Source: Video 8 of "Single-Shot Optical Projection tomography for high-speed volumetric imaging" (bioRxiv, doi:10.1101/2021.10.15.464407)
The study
The authors build a low-cost microscope that records 8 projection views at once on 4 cameras, without rotating the sample, and reconstruct a 3D volume from each shot. They try it on moving samples.

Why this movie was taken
To try the method on an unrestrained animal. A 4-day-old wild-type zebrafish embryo, not anaesthetised, is in a wide water-filled tube (5 mm inner diameter in the text, 1 cm in the figure legends) and can enter or leave the imaged volume. There is no fluorescent marker: contrast is absorption of transmitted white light, mainly by natural pigment, inverted so that bright means more absorption. Single panel, 3D rendering in a wireframe box. Colour means time, not a marker or depth: each of 12 volumes has its own colour (bar at top, 0 to 176 ms, teal through blue, pink and orange to green). Up to 4 volumes are overlaid per frame, so several shapes can be the same fish at different times. Volumes are 16 ms apart, camera exposure 5 ms. Scale bar 100 µm (video legend; the matching figure says 1000 µm).

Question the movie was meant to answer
How do the position, orientation and shape of the embryo change from one volume to the next?

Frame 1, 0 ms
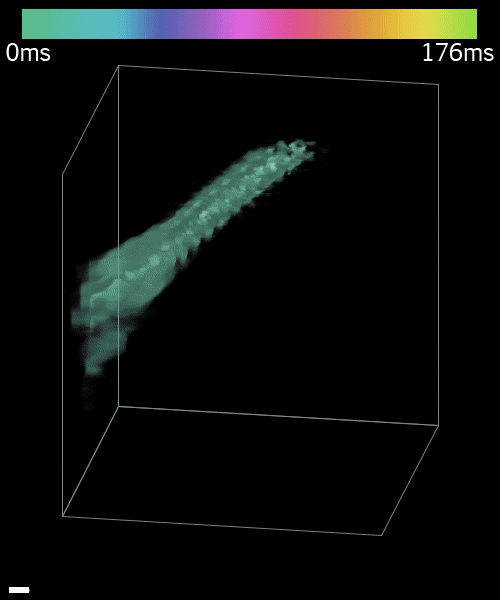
The system is a 4-day-old zebrafish larva, awake and free to swim. Its trunk is a flexible notochord flanked by segmented blocks of muscle. From other work, spinal circuits, driven from the hindbrain, contract left and right muscle alternately, sending bends tailward that push on the water. At this age larvae typically swim in short bouts separated by rests, with tail beats lasting about 40–60 ms (PMC3752323), while an escape bend can form in about 10 ms. Volumes 16 ms apart should therefore catch changes in posture and heading, but may skip phases of a fast beat.

In this first volume the larva holds its trunk nearly straight, with no strong bend. One time point cannot separate rest from a glide, but the longer recording of the same larva shows it holding this posture for about 0.13 s beforehand, so it is at rest between bouts. The body thickens toward the yolk and head region, which is cut off at the face of the volume, and narrows toward a tail that runs out through the roof of the volume. Strongly absorbing spots lined up along the trunk are probably melanophores, the melanin-filled cells that form stripes in larvae. The serrated edge could reflect pigment or body segments, but eight views may also produce such teeth. The visible body spans about 1.5 mm with the 100 µm bar, plausible for part of a larva; 1000 µm would make it impossibly long.

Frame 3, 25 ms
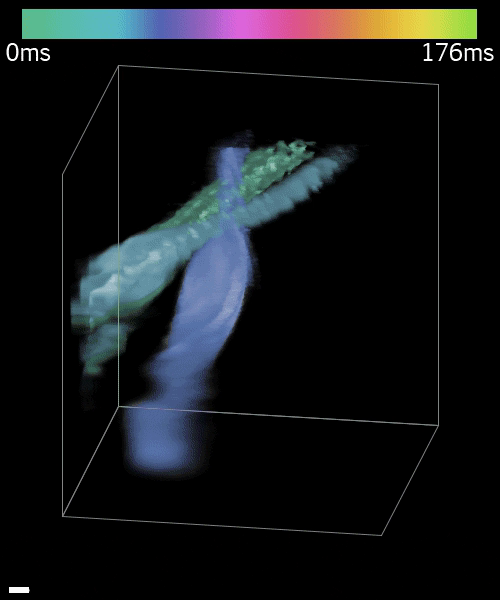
The larva has begun an active movement: first a tail-side bend, then a fast reorientation of the whole body. In the second volume its thick front part stays almost in place while the narrow rear trunk swings to one side, as expected if trunk muscle shortens on that side and the other side relaxes. This argues against rest, though the trigger is unseen.

One volume later the whole body has turned by roughly 45° in this view and forms a shallow S. The rear trunk now lies on the other side of its starting line, but a body pivoting about its middle would carry it there anyway, so this crossing does not by itself show that the opposite muscle has taken over. The thick part has shifted roughly 0.5 mm in this view, about 30 mm/s, probably by pushing water aside with the bend. The pigment line now runs along one edge, which could mean a small roll; side-on views of the same volumes show the back and belly keeping their sides, so a large one is unlikely.

A turn or the start of a swim bout both fit. The smeared front end, probably motion during exposure, hides the head's posture.

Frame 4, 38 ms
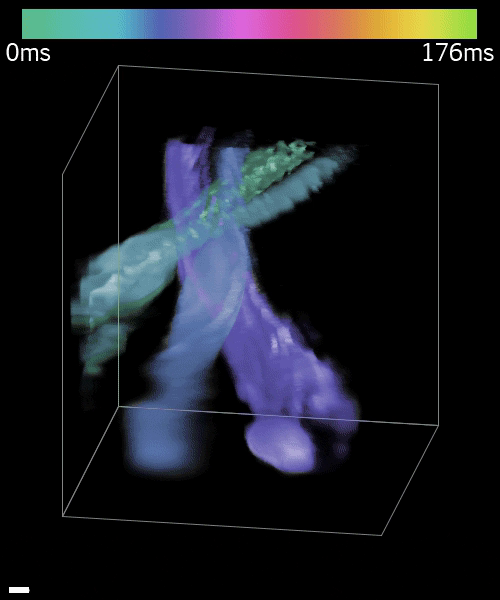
The larva keeps turning: in one 16 ms step its front end swings about 0.6 mm across while the visible rear trunk moves about 0.25 mm the other way, so the body pivots around mid-trunk more than it travels. The body axis rotates roughly 35° in this view, in the same sense as the step before. Two successive swings the same way favour a turn over straight swimming, where the head would wag back and forth, though whether it is an escape or a routine turn stays open.

The trunk now curves gently toward the opposite side from the last volume. Probably muscle on the other flank has taken over. A roll could also flip the apparent curve, but side-on views of the same larva show its back and belly staying on the same sides, so muscle is the better explanation.

The front end is now better resolved and ends in a dense, rounded lobe about 0.3 mm long. It is probably an eye, rich in melanin from the retinal pigment epithelium and close to the size of the eyes of a confined 4-day larva imaged by the same method, which supports this being the head.

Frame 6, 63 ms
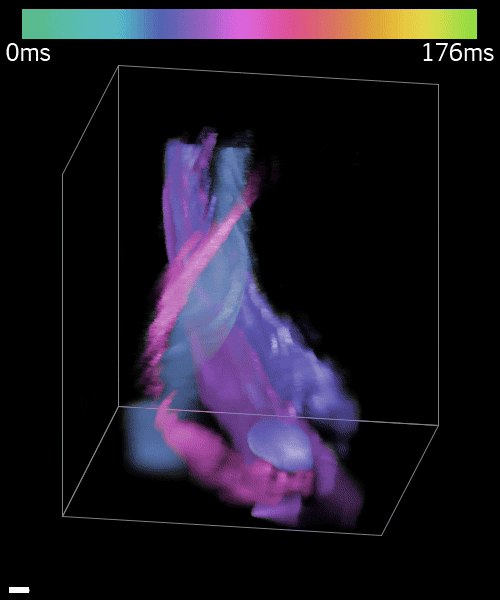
The larva first moves forward with little further turning, then folds into the deepest bend so far. In the first new volume its front end lies about 0.3 mm further along nearly the same heading, while the rear trunk follows the path it already held, so the push now goes mostly into travel.

One 16 ms step later the body bends through roughly 90° in this view. The thin tail slants back across its old line and the thick front part points further round in the same sense as before. The trunk curves toward the same side in all three latest volumes, so muscle on that flank probably shortened more strongly, which favours a sustained turn, though a fast beat could slip between volumes.

The bend itself fades to a gap here, but other viewpoints of the same volume show the trunk running unbroken into the front part, so this is one folded larva. The dense lobe does not reappear clearly because the front end has now reached the floor of the imaged volume and is probably partly cut off; its absence therefore says little against its being an eye.

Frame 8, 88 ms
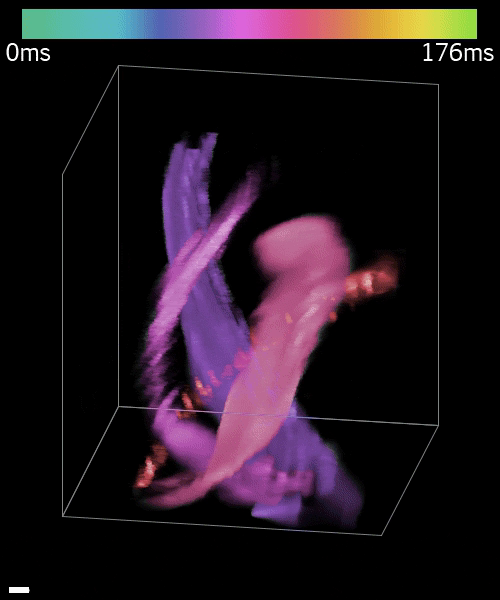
The larva completes a near reversal of heading and then opens out of its bend. In the first new volume its thick front end points roughly opposite to its starting direction, with the tail now where the front used to be. A dense, rounded lobe of about eye or head size again caps the thick end, which supports that end being the head. The heading has turned about another 90° in this view in one 16 ms step. The body forms a broad C, with front and tail both curling toward the side it has been turning to, so muscle on that flank was probably still dominant. This strengthens the case for a turn spread over several volumes; an escape remains possible.

By the next volume the C has opened: the front trunk is nearly straight and the rear trunk bends about 30° the other way, while the body axis has swung back by roughly 20°. Probably the opposite flank has contracted, aided by elastic recoil of the notochord. In other work a startle C-bend is likewise followed by a counter-bend that partly reverses the turn (PMC3281131). Here the larva appears mainly as a row of spots about 80 µm apart in places, probably melanophores, because weakly absorbing tissue is lost from the rendering, so the front end is uncertain.

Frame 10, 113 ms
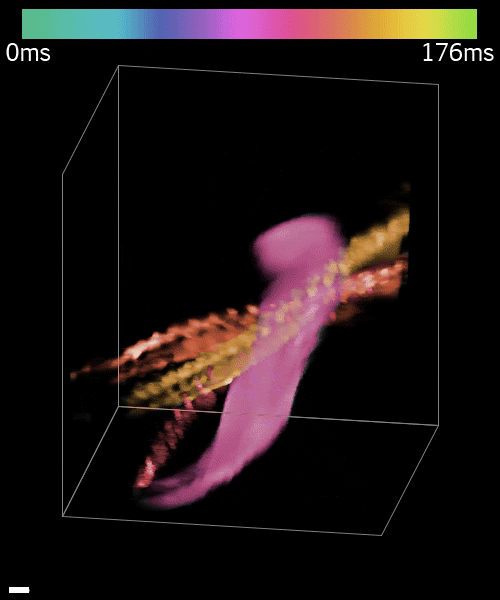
The larva has stopped its large turn and now makes smaller swings to either side of a roughly steady axis. In the first new volume the tail sweeps about 0.6 mm sideways while the opposite end hardly moves, so the body swings roughly 20° in this view. One 16 ms step later it swings about 15° back, as tail and front shift in opposite directions. The trunk stays nearly straight. A tail sweep of about 40 mm/s suggests active beating rather than passive drift, so left and right muscle probably now alternate more evenly; damped recoil could add to it, and faster beats could be missed.

The tapering tail settles the front end left uncertain before: the head probably lies beyond the face of the volume that cuts off the thicker end, so its posture and forward travel cannot be judged.

Two rows of spots, about 150 µm apart, now run along the trunk. This fits separate melanophore stripes, and strengthens the pigment reading over reconstruction teeth. They need not mean a new flank has turned into view, because side-on views show the back and belly still on the sides they had at the start.

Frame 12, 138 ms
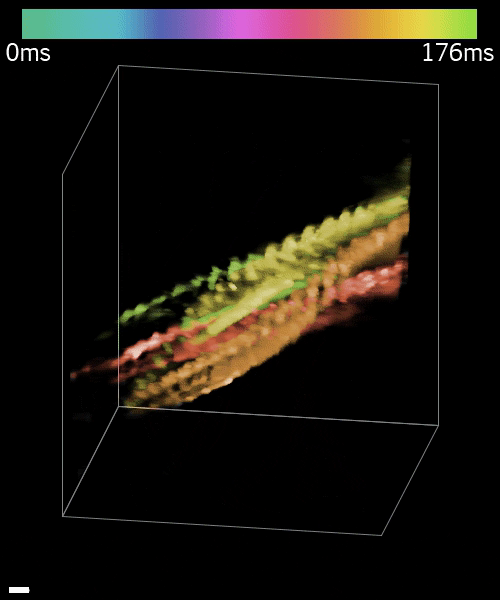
The larva keeps its new heading and is still beating its tail, so the turn has given way to forward-type swimming beats or a damped glide. In the first new volume the front trunk shifts about 0.2 mm to one side while the tail stays close to where it lay. One 16 ms step later the front trunk has barely moved, but the tail has swept about 0.4 mm across to the other side. Probably muscle on that flank then contracted, with stiffer front segments holding steady; elastic recoil or a partial roll could add to it. The tail now lies to the same side as three volumes, about 48 ms, earlier, close to the 45 ms beat measured after the first bend in other larvae (PMC3752323), although faster beats could still be missed.

A smooth band about 0.7 mm long lies opposite the spot row and ends before the tail narrows. It may be the yolk extension or ventral pigment, with the spots then being dorsal melanophores. Its rear end moves only about 0.1 mm between the two volumes, which suggests little forward travel in this step.

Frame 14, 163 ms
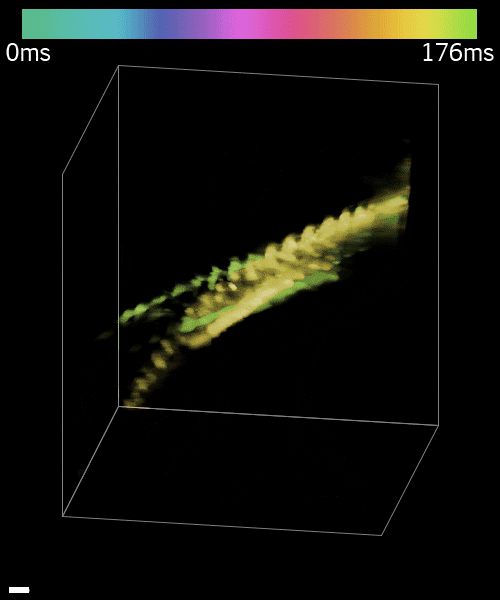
The larva shows no new posture here: only earlier volumes drop out, leaving its last two, 16 ms apart, in clear view. They show the final tail movement more as straightening than as a strong new bend. In the first, the tail angles about 20–30° off the trunk line just behind the smooth band; in the second, tail and trunk lie almost in line, while the front trunk has barely moved. Elastic recoil of notochord and muscle could therefore explain much of this sweep, though contraction on the opposite flank remains possible. It fits a bout that is weakening, but these volumes alone cannot confirm rest.

The smooth band, now uncovered, is about 0.7 mm long in the first volume and nearer 0.9 mm in the last, still compatible with yolk extension or ventral pigment; the difference probably reflects how much weakly absorbing tissue is rendered. The slanted teeth above it repeat about every 100 µm, close to the expected length of a muscle segment, so segment-aligned pigment or myotomes are plausible, though reconstruction could sharpen them.

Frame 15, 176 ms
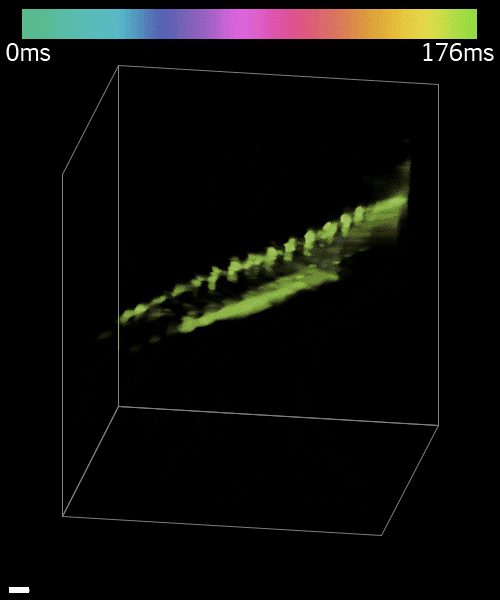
The larva shows no further movement here: the second-to-last volume drops out, leaving the final one alone. Its trunk and tail lie almost in line, with no strong bend. Across the record the larva therefore went from a nearly straight body, through a large turn lasting several volumes, to weaker tail swings and a straight posture again. This fits one swim or turning bout losing force, but a single posture cannot separate rest from a glide or the mid-phase of another beat.

Uncovered, the trunk shows two strongly absorbing edges about 0.2 mm apart with little absorption between, as expected if transparent muscle and notochord lie between dorsal and ventral melanophore stripes. The toothed edge still repeats about every 100 µm, so the segment reading holds. A few faint spots continue tailward in line with the smooth band, which slightly favours ventral pigment, perhaps overlying the yolk extension, over yolk alone.

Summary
An unrestrained zebrafish larva bends a flexible, notochord-supported trunk by contracting segmented muscle, in other work under hindbrain and spinal control. I use volume times here (colour order, 16 ms steps), which differ from some earlier note labels.

At 0 ms the trunk was nearly straight; the longer recording of the same larva shows it holding still for about 0.13 s before this, so the movie catches the start of a bout. The rear trunk bent at 16 ms. By 32 ms the whole body had pivoted by roughly 40–45°, and by 48 ms by about another 35°. Between 48 and 64 ms it hardly turned and moved forward about 0.3 mm. It folded through roughly 90° in this view at 80 ms and formed a broad C at 96 ms, pointing almost opposite to its start. Curvature toward one side from 48 to 96 ms suggests that muscle on that flank dominated.

At 112 ms the C had opened and the rear trunk bent the other way, probably through opposite-flank contraction plus elastic recoil, and the axis swung back by about 20°. Smaller swings followed at 128–160 ms, and trunk and tail were almost in line at 176 ms. The tail lay to the same side at 128 and 176 ms, which fits a beat of about 48 ms. This is one turning bout losing force; in the longer recording small movements continue and the larva settles about 0.1 s later.

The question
The movie answers this partly. Between volumes parts of the larva shifted by up to about 0.7 mm, its axis rotated by tens of degrees, and its shape changed from straight to shallow S, deep fold, broad C, counter-bend and nearly straight again. The 38 ms frame best shows the early rotation and pivot, the 88 ms frame the fold, reversal and opening, and the 138 and 176 ms frames the small swings and final posture.

Combining this view with the side-on view of the same volumes in a companion movie gives a reversal of about 150–175° in 3D, with the body staying close to one plane, nearly the plane of this view. Head and tail tip leave the volume at its faces, so travel of the whole animal and exact speed remain uncertain. Steps of 16 ms may skip beats, and the scale depends on the 100 µm bar.

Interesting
1. The reversal took about 80 ms and came in two steps, separated by one volume of almost straight travel. In other work the first tail cycle of a turn lasts about 59 ms and later cycles about 45 ms (PMC3752323), and a startle C-bend can turn a larva by about 180° before a partly reversing counter-bend (PMC3281131). A single slow, large-angle turn and two same-sided bends both fit; an escape with skipped phases is not excluded. Confidence is low. Imaging at 500–1000 volumes per second with a timed stimulus, with and without Mauthner cells or turn-controlling hindbrain projection neurons, would test this.

2. The larva reversed almost in one plane without a large roll: side-on views keep the dorsal spots and the yolk side where they were before and after, as expected if sideways bending alone drove the turn. Confidence is moderate; a small roll would be missed. How this plane lies relative to gravity is not known. Tracking both eyes and the swim bladder in 3D would measure roll, and vestibular mutants could test its control.

3. The toothed edge repeats about every 85–100 µm in volumes with the body fairly straight, perhaps from pigment aligned with muscle segments. Confidence is moderate for a segmental origin and low for pigment, as eight-view reconstruction could sharpen it. Imaging pigment-free *nacre* larvae, a myotome-boundary marker and a still larva with many views would separate these.

